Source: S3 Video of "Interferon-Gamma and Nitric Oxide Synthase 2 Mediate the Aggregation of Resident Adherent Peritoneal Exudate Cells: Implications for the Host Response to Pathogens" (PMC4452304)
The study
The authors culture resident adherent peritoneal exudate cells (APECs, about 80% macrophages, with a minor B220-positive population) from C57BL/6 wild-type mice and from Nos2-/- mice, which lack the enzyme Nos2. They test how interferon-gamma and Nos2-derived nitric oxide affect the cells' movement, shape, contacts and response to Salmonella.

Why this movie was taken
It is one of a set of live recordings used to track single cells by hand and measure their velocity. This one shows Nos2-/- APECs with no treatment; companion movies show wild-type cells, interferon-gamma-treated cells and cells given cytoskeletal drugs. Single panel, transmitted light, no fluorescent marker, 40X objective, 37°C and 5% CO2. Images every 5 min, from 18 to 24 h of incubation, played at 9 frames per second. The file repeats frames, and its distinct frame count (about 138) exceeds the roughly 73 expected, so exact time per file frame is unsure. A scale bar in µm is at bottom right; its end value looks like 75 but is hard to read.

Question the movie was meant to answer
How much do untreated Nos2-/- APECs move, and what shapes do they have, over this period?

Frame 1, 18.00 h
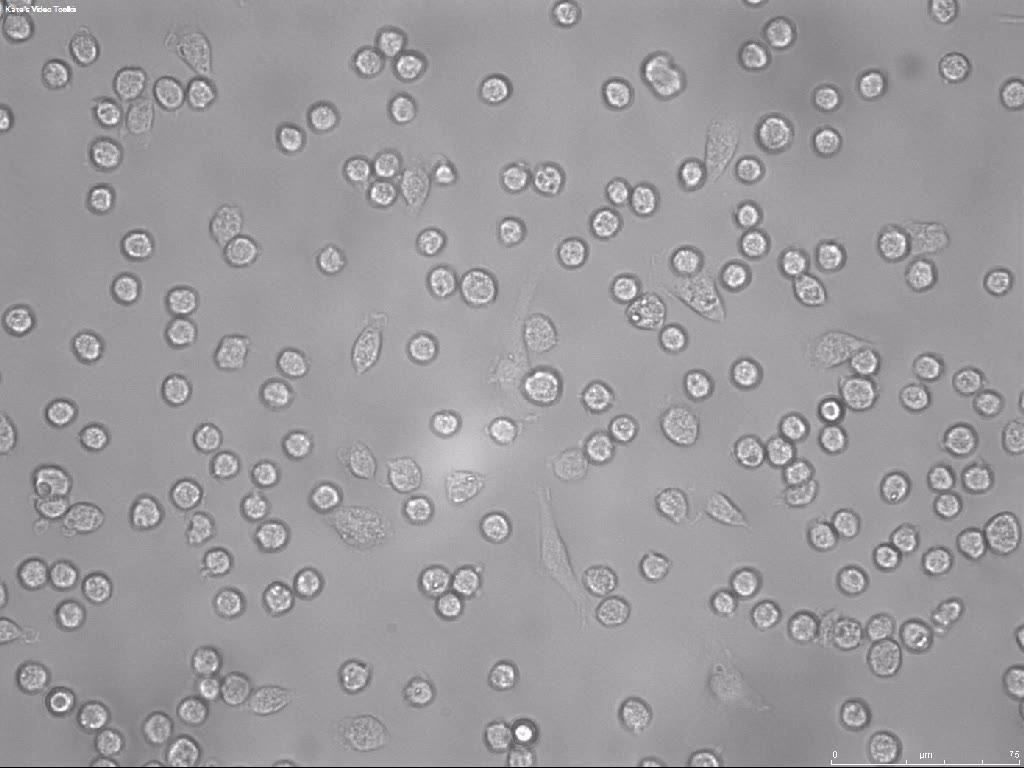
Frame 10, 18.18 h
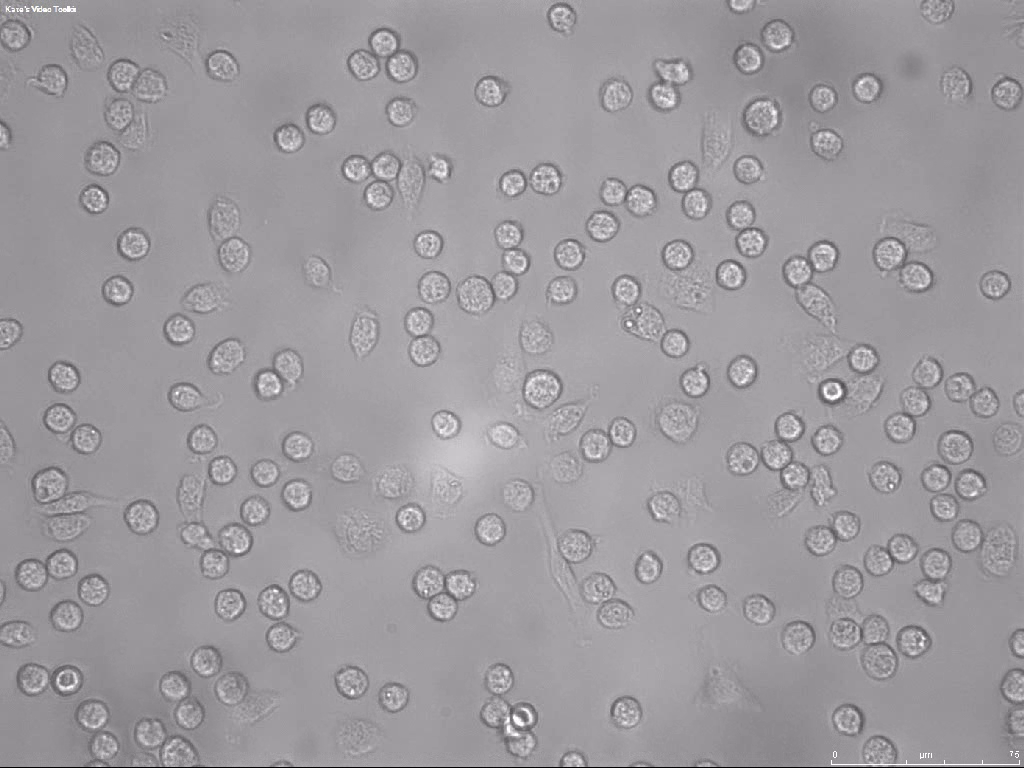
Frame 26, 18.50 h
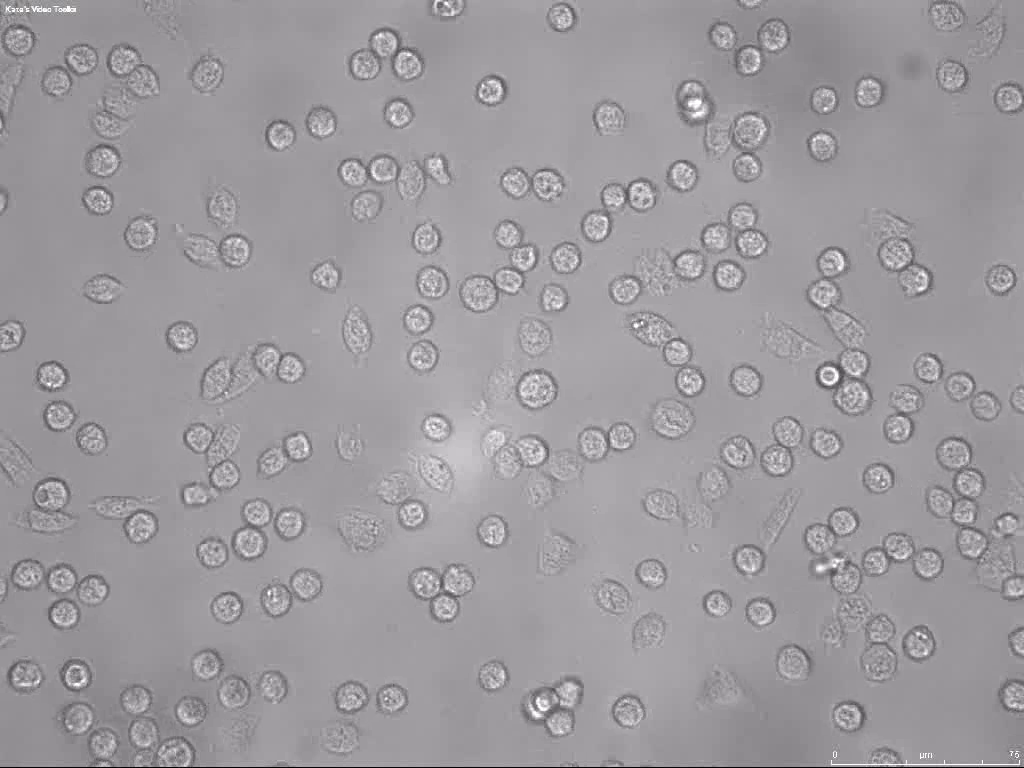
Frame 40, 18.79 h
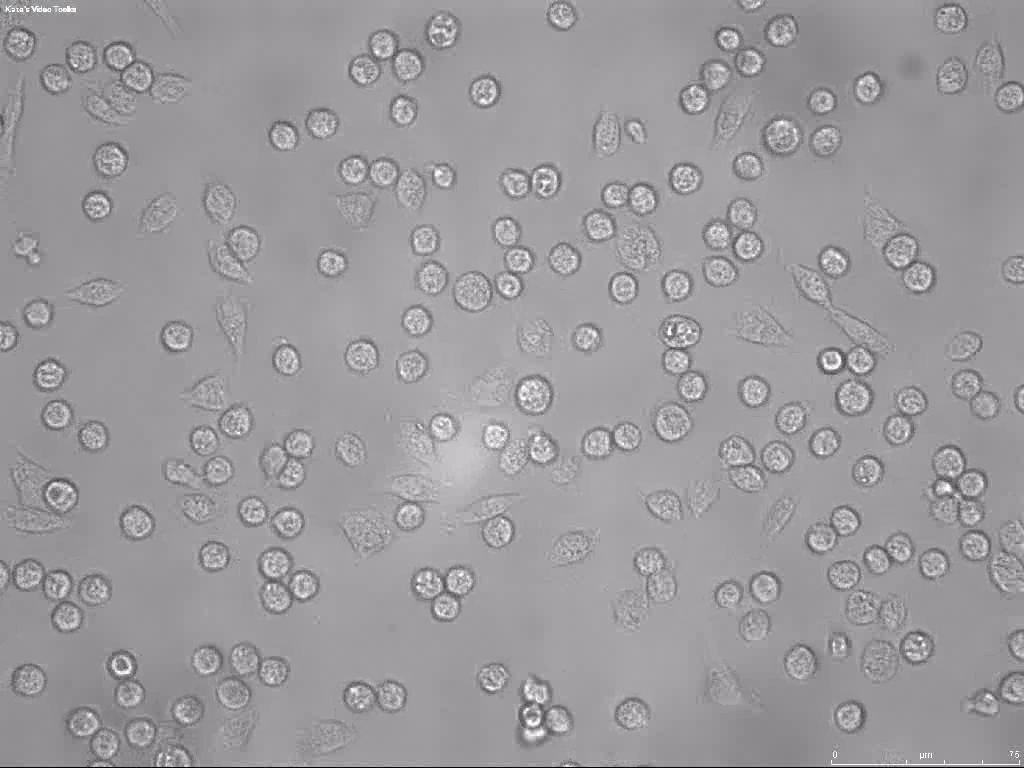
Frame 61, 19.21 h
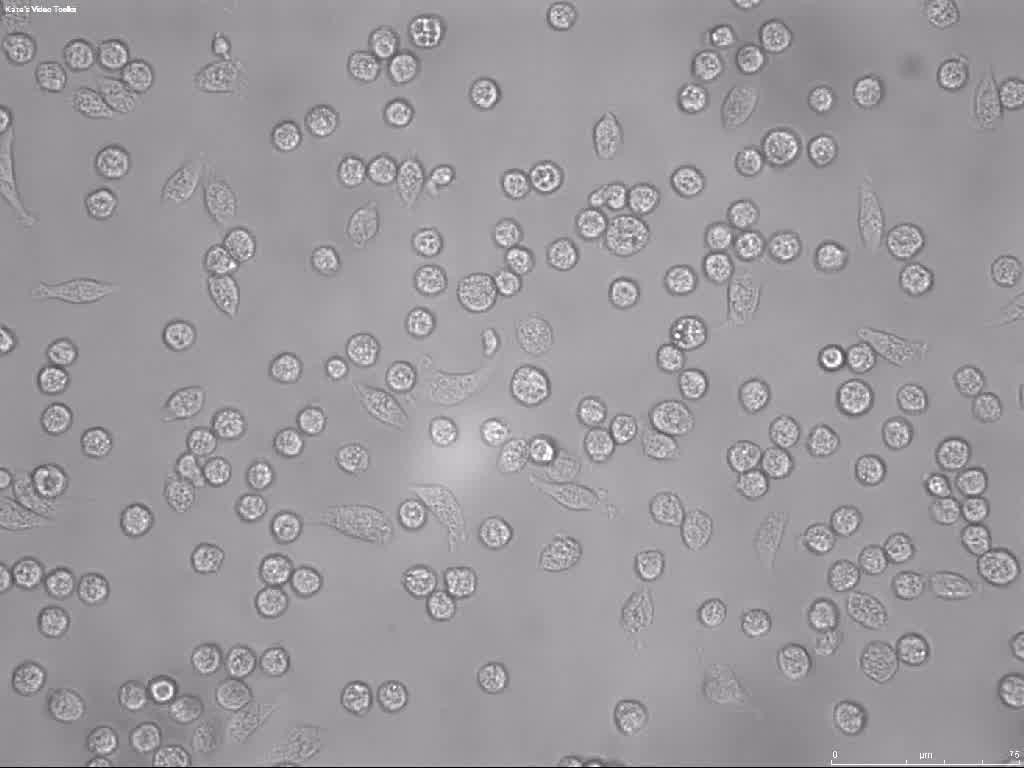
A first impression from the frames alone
A cell with bright inclusions travels one persistent straight course for about 4 labelled hours, with its inclusions mostly at the rear, even while round. Seen: this cell is identifiable by its inclusions. It moves in one direction by roughly six round-cell widths between 18.0 and about 22.1 h, with little sideways deviation after the first half hour. Neighbours stay put, so field drift does not explain it. It repeatedly switches between oval, pointed and dark-rimmed round forms without reversing overall. In most sampled frames the inclusions lie on the trailing side; after it stops (about 22.2 h onward) they lie nearer the top of the cell. The notes treated its rounding as shape change in place, so the slow cumulative journey was missed. Inference: it may hold a stable front-rear axis through rounding, with vacuoles held behind the nucleus or leading cytoplasm. Short-window displacement statistics would miss such slow persistent movers.

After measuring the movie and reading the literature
One macrophage keeps its rear while pausing
One macrophage with bright spots inside it crept about 65 micrometres in one general direction, with a long pause, and the spots stayed on its back side even while it was round and still; but two other moving cells carried an inclusion at the front, so this is 1 cell of 3 and not a rule.

The general claim fails on count: of three moving cells with visible inclusions that I followed, one carries them at the rear and two at the front. What remains is a real single-cell observation.

That cell is a resident peritoneal macrophage lacking Nos2, recognisable by two or three bright inclusions. I followed it through every distinct image to frame 236 and by sampled frames to the end. By frame 213 it had moved 162 px, about 65 um, mainly rightward. Stage drift is negligible, and random steps of the same length would almost never carry it so far. But it was picked for having moved far, a persistent random walk was not tested, and its directional correlation fades within about ten images. Automatically followed neighbours moved a median of 9 px and at most 61 px, in a sample that misses fast cells.

The course is less tidy than described. The cell moved down, then right, rounded and paused from about frame 48 to 92, slipped back about 12 px, moved right in further bursts, rounded again and stayed put. Duration is uncertain: the S4 clip's clock shows about 2.5 min per image, half the stated interval, so the trip took roughly 3 or 6 hours.

The inclusions lay on the left in 75 of 75 images, including the round pause. When elongated, the cell moved away from them in 93-100% of multi-image steps; when round, in only 64-73%. They were about 50 degrees off the rear in the first phase and swung to the top after the stop. What persisted through rounding is the position of the inclusions. That fits a retained front-rear axis, but equally a cell that hardly rotates. One cell going one way cannot separate these.

The contrary cells are a tailed cell in the same movie with a clear vacuole at its advancing end and an interferon-treated Nos2-/- cell in S4 with its inclusion on the ruffling, leading side.

The passages and Fig 8 of the paper reduce motility to velocity per cell; supplementary Fig. D could not be viewed. Rear endo-lysosomes in crawling leukocytes and persistent migration along an organelle axis are published. That velocity alone hides slow persistent movers is a fair but routine point (inference).

Verdict: a well-tracked single-cell example of known behaviour; polarity memory through rounding is possible but untested.

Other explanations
1. Coincidental landmark (about 30%): a slowly rotating cell keeps a cluster on one side and happens to travel the other way. With n=1 and one main direction this cannot be excluded, and the two front-carrying cells favour it over any causal link. 2. Contact effects (about 5% as main cause): the cell touches small round cells for much of the journey, which may block or guide it; frames 180-185 look free of contact while it advances, and the neighbours stay behind. 3. Field drift: excluded. 4. Identity swap: excluded to frame 236 by every distinct image. 5. Unbiased random walk with the same steps: rejected for this cell, but the cell was chosen because it had moved far, and a persistent random walk is neither tested nor excluded.

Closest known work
Nearest opened: PMC13503823 (passages): endo-lysosomes gather at the uropod of migrating T cells, and the paper cites the same in dendritic cells. Same: vesicles at the rear of a crawling leukocyte. Differs: labelled organelles; resting round T cells have them around the nucleus, whereas this one macrophage keeps unlabelled inclusions on one side while round.
PMC8963884 (opened by passages): RPE1 cells persist about 2-2.5 h with the Nucleus-Golgi axis aligned to movement. Same: internal axis and persistent motion on an hours scale. Differs: cell type, organelle, no rounding pauses. It cites Prentice-Mott 2016, whose title states directional memory from long-lived cytoskeletal asymmetries (not opened).
PMC10881148 (abstract opening only): macrophage persistence in 2D depends on matrix. PMC9179490 (abstract opening only): centrosome behind the nucleus in migrating Dictyostelium.
Left as new: one anecdote of a rear-side inclusion cluster kept through a rounded pause in a macrophage.

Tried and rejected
LoG detection gave off-centre points. A watershed tracker lost the focal cell to its neighbour. A first outline tracker cut off the inclusions and was replaced by one forced to enclose them. That version starts from centres I read by eye and looks for inclusions near their last position, so it favours continuity; the montage was checked by eye, and the inclusions are visibly on the left, but the percentages carry that bias. Automatic scoring of every cell in all movies did not finish, so the 3-cell count is hand-picked. A bright-spot finder mostly marked ordinary granularity.

